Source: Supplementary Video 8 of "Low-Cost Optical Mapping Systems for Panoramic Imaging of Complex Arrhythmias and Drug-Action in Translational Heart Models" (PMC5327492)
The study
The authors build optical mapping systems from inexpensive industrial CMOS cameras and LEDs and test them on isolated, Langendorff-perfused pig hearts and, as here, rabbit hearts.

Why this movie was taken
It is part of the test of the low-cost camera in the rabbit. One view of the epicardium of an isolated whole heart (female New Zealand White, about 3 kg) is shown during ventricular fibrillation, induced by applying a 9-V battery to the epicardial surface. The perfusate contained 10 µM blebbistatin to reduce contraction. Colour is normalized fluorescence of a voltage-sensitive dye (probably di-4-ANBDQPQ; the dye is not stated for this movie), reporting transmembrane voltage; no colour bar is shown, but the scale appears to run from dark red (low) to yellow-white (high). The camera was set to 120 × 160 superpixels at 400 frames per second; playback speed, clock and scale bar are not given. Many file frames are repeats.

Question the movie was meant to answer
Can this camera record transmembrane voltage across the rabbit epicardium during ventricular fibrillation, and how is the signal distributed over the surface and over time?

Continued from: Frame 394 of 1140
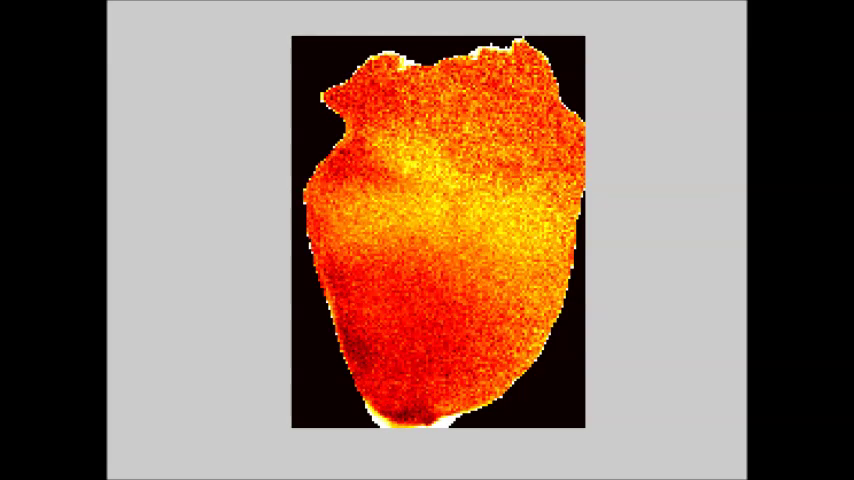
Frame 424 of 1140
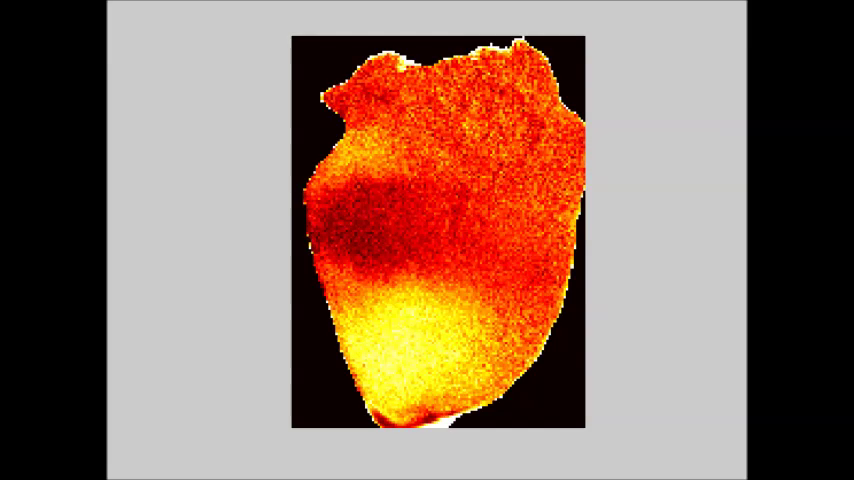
The lower ventricle fires again, by nearly the same route as last cycle. Its low signal first deepens across the near half, presumably as potassium currents finish repolarization and sodium channels recover. The near lateral edge by the apex then depolarizes, and a separate patch appears nearer the midline with a dimmer gap between them. The two merge quickly into one strongly excited dome. The edge now leads the midline by only about 4 file frames, against about 25 last cycle. Both sites recur, but their changing delay argues against one source feeding them by fixed paths; deep or far-side waves may be surfacing at each. The fainter rise higher on the near margin also recurs.

At the base, the oblique patch loses its far part while its remnant shifts into the basal part of the near-side wedge, so that muscle could be excited. The wedge's apical part instead joins a deeply repolarized mid-ventricular band, now lying ahead of the dome and probably next to fire. The far wall is still repolarizing gradually. The remnant's shift toward the near margin repeats the start of the earlier near-side turns. The atria show no clear wave.

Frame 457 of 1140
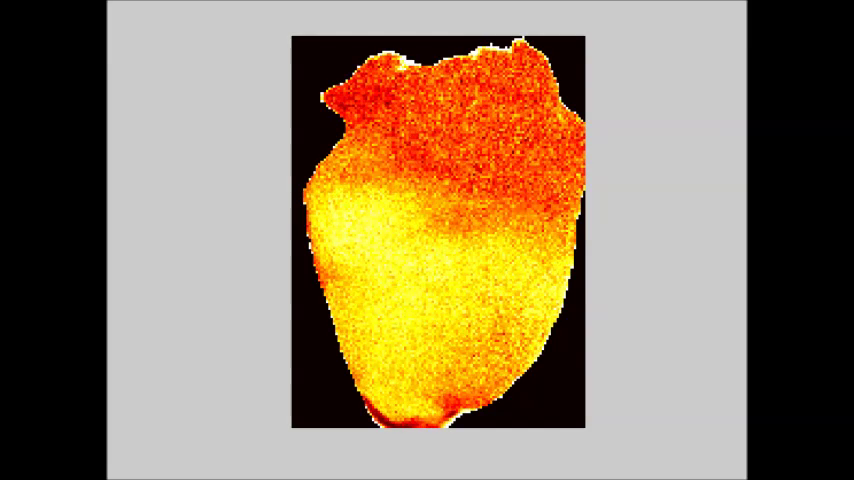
The dome now excites nearly all the lower and mid-ventricle, including the deeply repolarized band flagged as next. That band first rises weakly across its width, then strongly, so the front may be slanted through the wall or joined by excitation from deeper muscle. At the same time the near basal margin depolarizes at its edge and spreads apically and inward to meet the dome, as last cycle. It is continuous with the basal remnant, so that weak wave probably turned down the margin; input from the unseen side remains possible.

The near half of the band, lowest beforehand, becomes one of the most strongly excited areas, consistent with deep repolarization restoring sodium channels. The near-side lateral spot lags again but largely fires, favouring slow conduction over fixed block. The central and far-side base, which fired or repolarized more recently, resists: the front stays fairly sharp there and creeps basally, probably through partly refractory muscle. Because dome and margin wave close over the near-side pivot almost together, no low muscle is left there to turn around, and that re-entrant turn probably ends here. The atria show no clear wave.

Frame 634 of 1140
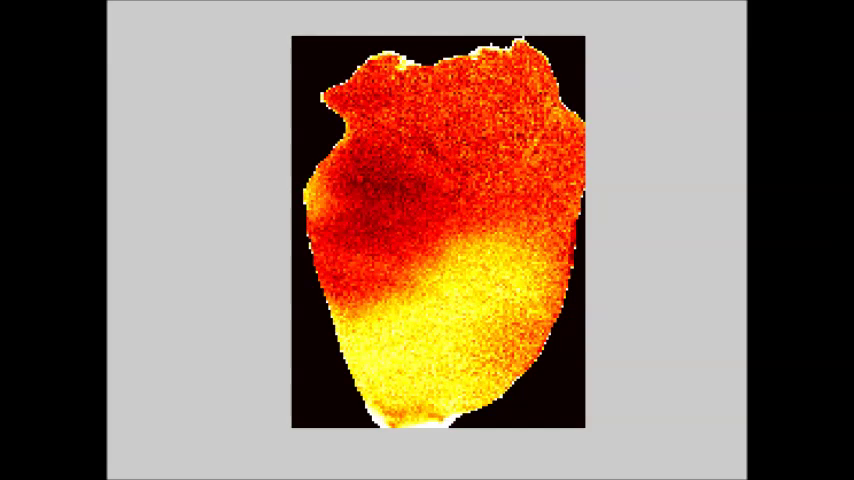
The ventricles have become more organized: the base now fires more strongly, about a third of a cycle after the lower ventricle instead of about half. About two cycles after the last note, apical waves begin at the midline by the tip, with the near lateral edge following some 4 to 6 file frames later across a gap, whereas before the edge led. The midline entry has therefore overtaken the edge. In the cycle just before this one, the dome and a wave from the near basal margin closed over the deeply recovered base, filling its near and central parts almost to the atrioventricular groove. Repolarization then ran from apex to base, and no separate basal wave appeared while the lower ventricle recovered.

The slow basal route is therefore not needed every cycle, and no lasting turn is seen around the base now. More fully repolarized, the base probably had more available sodium channels, so the front was slowed less. It is low again now, with its near margin just starting to fire, so it could follow suit. The far margin near the apex still lags. Earlier in the interval the atria depolarized once more, from the far side to the near-side appendage, about two ventricular cycles after their last wave. Re-entry through the unseen side or deeper muscle could sustain the ventricular rhythm.

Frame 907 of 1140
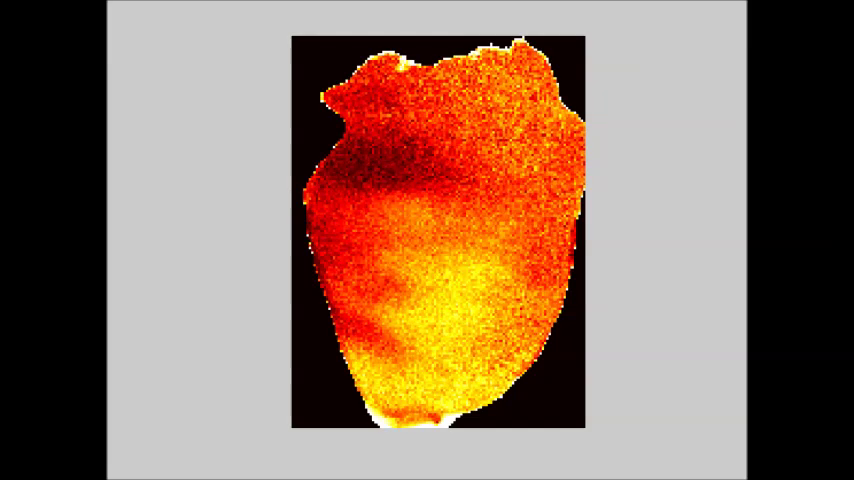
The organization seen earlier has not lasted. Over nearly three cycles, waves in the lower ventricle weaken and leave low islands, and the base again fires while the lower ventricle repolarizes. In the latest cycle the near basal margin depolarizes late and sends a tapering band inward, bypassing the muscle just below the atrioventricular groove. That muscle was still losing signal from its previous excitation, so it was probably refractory, and it misses a beat. It is now deeply repolarized and could fire next.

The next apical wave starts as one patch at the midline near the tip. The near-side edge, once first to fire, has fallen step by step from about 6 to more than 20 file frames behind the midline, so its entry has drifted out of step rather than switched off at once. The wave climbs the midline and meets the fading band, leaving the near wall low. The near-side lateral spot fires last and briefly outlasts its neighbours, supporting slow conduction there over fixed block.

One clear atrial wave crossed early in this interval, again ending in the near-side appendage. Far-side atrial signal now rises while that appendage stays low, probably another starting. Surface turns are at most brief, with none as persistent as the early loop.

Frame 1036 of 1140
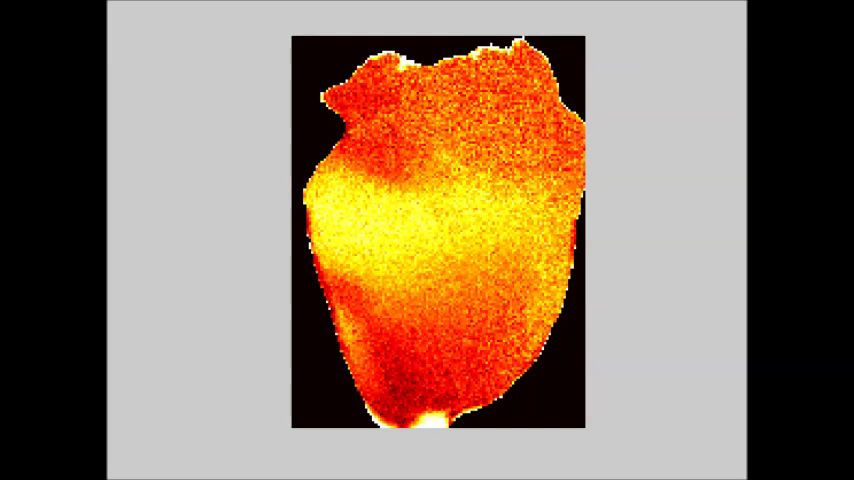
Base and apex fire alternately once more, but one round does not make a settled sequence. The deeply repolarized base flagged last time fires strongly, while the lower ventricle and then the near-side mid-ventricle repolarize. It fires just as the atrial wave, having started on the far side, reaches the near-side appendage; one view cannot tell whether either triggered the other. The next apical wave again starts at the midline near the tip. It climbs past the far side of the low mid-ventricular band, then spreads through it toward the near wall. This band, the most deeply repolarized, becomes the most strongly excited muscle, consistent with full sodium-channel recovery.

The front then stalls just short of the atrioventricular groove. The base beyond had only just repolarized and is probably still partly refractory; only its central part rises faintly, so it may fire next. Meanwhile repolarization moves up from the apex.

The near lateral strip by the apex, once first to fire, is now about half a cycle behind the midline, continuing its gradual drift. No lasting surface circuit is seen.

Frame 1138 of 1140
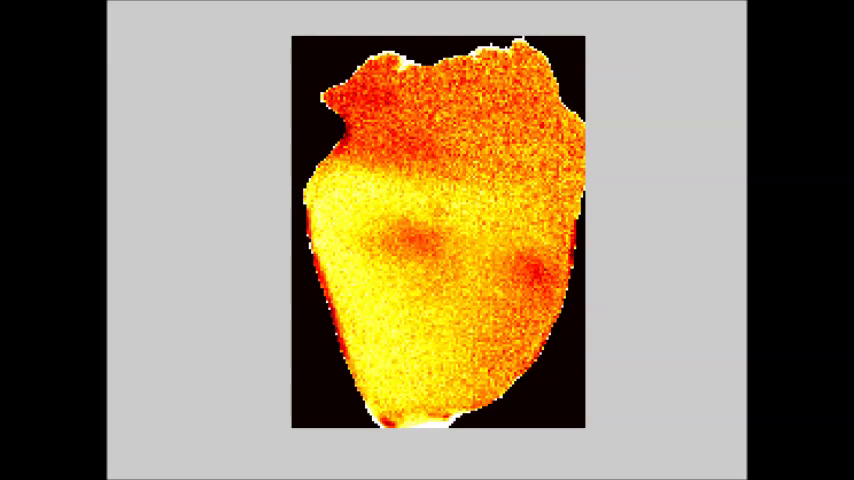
The ventricles remain in fibrillation, and another wave crosses most of the visible ventricle as the recording ends, after the longest pause of the recording. The midline of the lower ventricle waits about 115 to 130 file frames instead of the usual 95, and reaches its deepest repolarization, presumably restoring sodium channels. Meanwhile the strip just short of the atrioventricular groove rises only weakly, so the alternation with the base persists at most as a faint response.

The next wave appears broadly on the far side of the lower ventricle, not at the midline near the tip, so the usual entry probably failed or was late and excitation arrived by another route, or deeper muscle is surfacing there. It sweeps to the near wall, then reaches the base on the far side before the near side. Excited muscle closes around a shrinking central island, probably through converging fronts, and the far side of the lower ventricle already dims. The front stays sharp at the basal strip, probably still refractory.

Another atrial wave crosses to the near-side appendage as the ventricular wave begins. The early figure-of-eight turns have not returned as a lasting loop, so re-entry at this stage is inferred, probably involving deep or unseen muscle.

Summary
In this isolated rabbit heart, each ventricular myocyte depolarizes, repolarizes and regains sodium channels, while gap junctions pass current to neighbours; fibrillation persists because waves keep finding recovered muscle. No clock is shown, but in the companion paced movie 280 ms spans about 225 file frames. If this file is timed the same way, a file frame is about 1.25 ms, the movie about 1.4 s, and the usual 95-frame ventricular cycle about 118 ms (8.5 Hz), within the 9 ± 2 Hz reported for rabbit hearts in blebbistatin (PMC7264405). From frame 1 to about 285, the basal wave ran down both side walls, merged in the lower ventricle and crept back to the base: about three laps of a figure-of-eight surface pattern. The far turn then broke (about 285-316), an apical wave took over, and the near turn faded by about 440. Apical waves first led at the near lateral edge (298-424), then at the midline near the tip from about 505, with the edge falling steadily behind. Around 530-600 one wave also took in the deeply recovered base. Waves then weakened and fragmented (about 660-900). The last wave came after a long pause, from the lower far side (about 1080). The heart was still fibrillating at the end.

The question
Partly, and strongly for the ventricles. The dye signal resolves fast depolarization, slower repolarization and changing wave routes across the visible ventricle in one continuous record. Frames 298 and 424 show contrasting patterns, with the base and then the lower ventricle excited; 1138 shows nearly the whole visible ventricle excited around a small low island. The signal is patchy, mobile and not uniform from beat to beat. The movie does not give absolute voltage, and without a scale bar it gives no conduction speed. Normalized signal also differs by place: the lower far wall is dim even when paced. Margins are unreliable because of probable residual motion (121, 1138), atrial signal is noisy, and unseen or deep sources cannot be traced.

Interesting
First, early fibrillation looks re-entrant on the surface: two pivots of opposite sense, at the near and far base, persist to about frames 440 and 285, while the paced movie shows none. Confidence is moderate, because the return path is faint, the near margin may receive input from the unseen side, and lines of block can mimic rotation in phase maps. The lower ventricle also kept cycles of about 86-100 frames after this loop ended, until the last lengthened to about 104-130. A deep driver or a refractory limit could explain that; confidence is low. Panoramic mapping with transmural electrodes could separate these.

Second, muscle that repolarized most deeply fired most strongly (346, 457, 1036), whereas just-repolarized base slowed or stopped the front. Within a site, peak signal tracked the depth of the preceding low, but hardly the length of rest. This fits recovery of excitability, though normalization and converging waves could contribute. Confidence is moderate; paced restitution curves with microelectrodes would test it.

Third, the atria depolarized six times, with the near-side appendage last each time, at about frames 120, 305, 494, 672, 922 and 1088. The first three intervals are about two ventricular cycles, the next about 250 frames and the last about 167. In the paced movie an atrial wave follows every ventricular beat at a steady delay of about 75 frames, so backward conduction is probably open and 2:1 ventriculoatrial conduction is more likely than an independent rhythm. The long interval coincides with a missed beat at the base. Confidence is moderate; atrial and His electrograms, before and after atrioventricular node ablation, would decide.

